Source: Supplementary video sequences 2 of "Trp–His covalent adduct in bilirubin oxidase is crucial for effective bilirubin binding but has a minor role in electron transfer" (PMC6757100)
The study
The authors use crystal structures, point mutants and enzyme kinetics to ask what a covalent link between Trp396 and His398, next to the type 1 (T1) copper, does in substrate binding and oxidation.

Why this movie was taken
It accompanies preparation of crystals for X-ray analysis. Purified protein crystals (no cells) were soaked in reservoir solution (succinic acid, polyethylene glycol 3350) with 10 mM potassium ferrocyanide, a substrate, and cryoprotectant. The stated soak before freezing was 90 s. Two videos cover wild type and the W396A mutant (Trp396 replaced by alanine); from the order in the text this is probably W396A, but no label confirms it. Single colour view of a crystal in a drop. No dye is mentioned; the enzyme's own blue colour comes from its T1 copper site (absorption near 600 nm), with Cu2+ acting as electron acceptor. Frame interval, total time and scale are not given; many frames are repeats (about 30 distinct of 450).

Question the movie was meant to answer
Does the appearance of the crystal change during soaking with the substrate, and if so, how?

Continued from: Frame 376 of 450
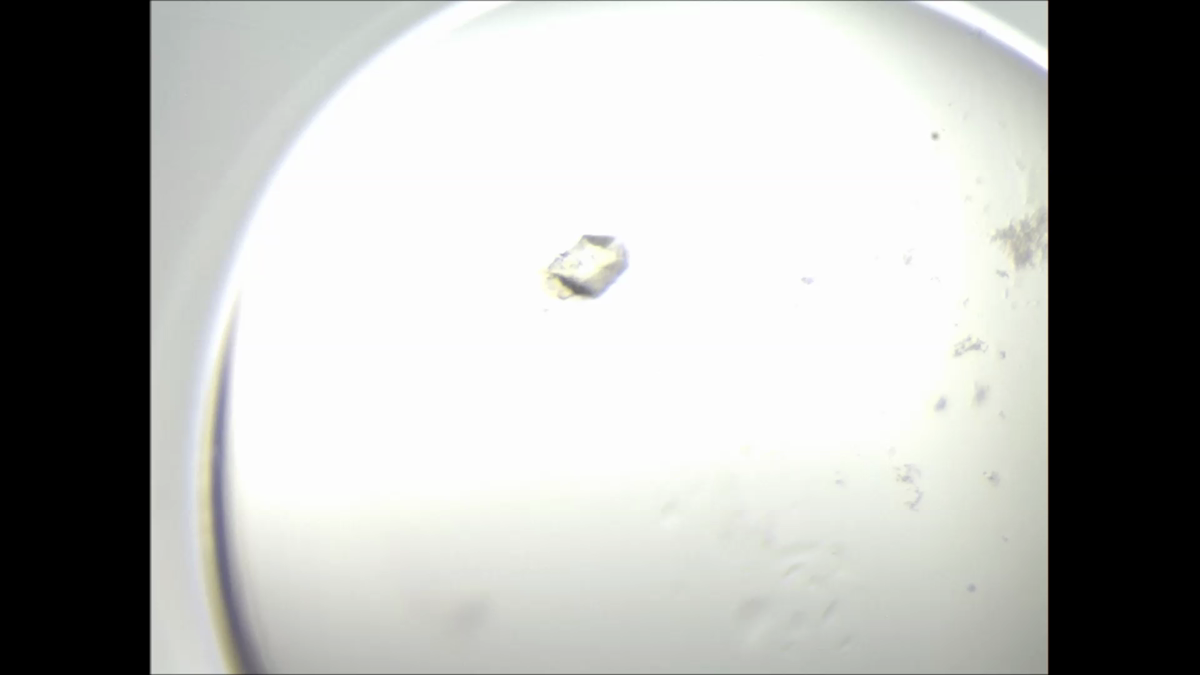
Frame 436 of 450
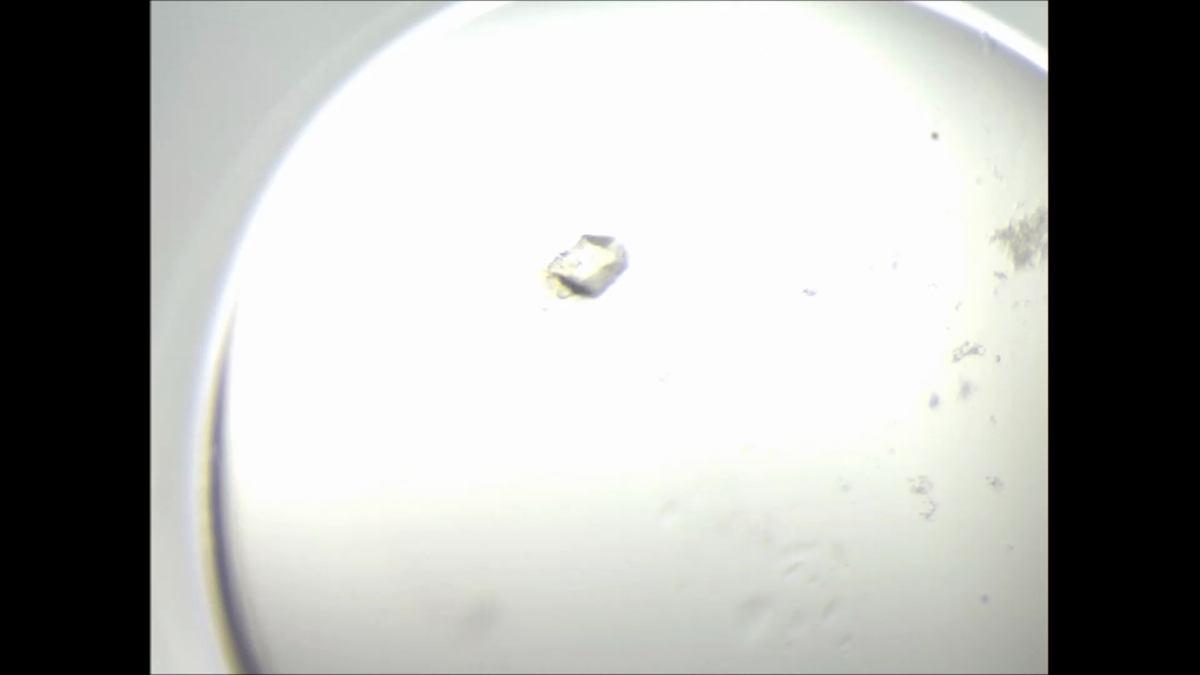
The crystal shows no visible redox change, so its T1 copper is probably still mostly Cu+. It holds its pose with no returning tint, and its facets, attached bits and remaining warm cast are unchanged. The liquid, however, is still slowly gaining a warm cast and is now clearly warmer than before the soak was added. Continued formation of ferricyanide is the simplest reading, which would mean that somewhere in the drop electrons are still passing from ferrocyanide to O2. The crystal is a likely source but not the only possible one.

Continued supply from the drop probably helps to hold the crystal's state. Enzyme is packed so densely in a protein crystal that its coppers can rival 10 mM ferrocyanide in concentration, so donor must keep diffusing in as it is used. The loose aggregates still creep in differing directions, so weak circulation could help renew it at the surface.

Overall, the crystal lost most of its T1 tint after the presumed soak, without visible lattice damage. Freezing now would probably trap a largely reduced T1 site, but colour cannot show where ferrocyanide binds or the state of the three-copper cluster.

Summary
Bilirubin oxidase in this crystal takes electrons from a donor at its T1 copper and, as known from this enzyme family, passes them to a three-copper cluster that reduces O2 to water. In wild type the Trp396-linked His398 is itself a T1 ligand (PMC6337666). Oxidised T1 Cu2+ is blue and Cu+ is colourless, so the crystal's colour reports the balance between electron entry and exit. From frames 1 to 91 the crystal stayed blue and the liquid's colour was constant, a probable pre-substrate baseline. A handling tool was over the drop by frame 91. By frame 106 the drop had bulged outward and the crystal had been carried off and turned, presumably as ferrocyanide soak was added. The blue weakened at frames 121 and 136. From frame 151 the crystal lay almost still, and the remaining blue kept fading in that pose until about frames 226 to 256. It did not return by frame 436, so T1 probably stayed mostly Cu+. Meanwhile the liquid slowly yellowed to the end, probably from ferricyanide. Facets remained sharp. No real times can be given because the frame interval is unknown.

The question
Yes: the crystal changed from blue to nearly colourless, with a faint yellowish cast, and showed no visible cracking or dissolving. The movie answers the appearance question clearly but its cause only partly. Frame 1 shows the blue state, frames 106 and 136 the partial loss, frames 151 to 256 the final fading in a nearly fixed pose, and frames 316 and 436 the lasting loss. The simplest reading is that ferrocyanide reduced T1 faster than O2 reoxidised it. The companion movie shows the same order: steady blue, tool, disturbed drop, then bleaching to a yellowish crystal in a yellowing drop. However, the added liquid is unlabelled, the crystal turned during the early change, and the background is saturated, so the extent and rate of reduction cannot be measured. There is no soak without substrate, and nothing here confirms which movie is W396A or allows rates to be compared.

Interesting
1. The blue did not fade evenly: one part kept colour at frame 136, and the last traces lay in the middle of the broad face. Ferrocyanide may move inward as a reaction front, limited by diffusion through solvent channels. Thickness and tilt could mimic this here, so confidence is low to moderate; in the companion movie a blue middle persists inside a paler rim in a still crystal, which supports it. Microspectrophotometry near 600 nm on fixed crystals of different sizes would test this.

2. The blue did not return between frames 256 and 436. Oxygen supply or electron transfer to the three-copper cluster may limit reoxidation, or the T1 site may have been altered. The persistence is well supported; its cause is not. Washing out donor in air, varying oxygen and measuring copper content would separate these.

3. The liquid kept yellowing after the crystal had bleached, while the field outside the drop did not change. Ferricyanide from continuing turnover is the likely cause (moderate confidence), but dissolved enzyme, precipitate or oxidation in air could contribute. The crystal's own cast appeared mainly as T1 absorption was lost, so it is probably unmasked colour rather than retained product. Absorption near 420 nm in crystal and liquid, with a drop lacking enzyme as control, would test it.

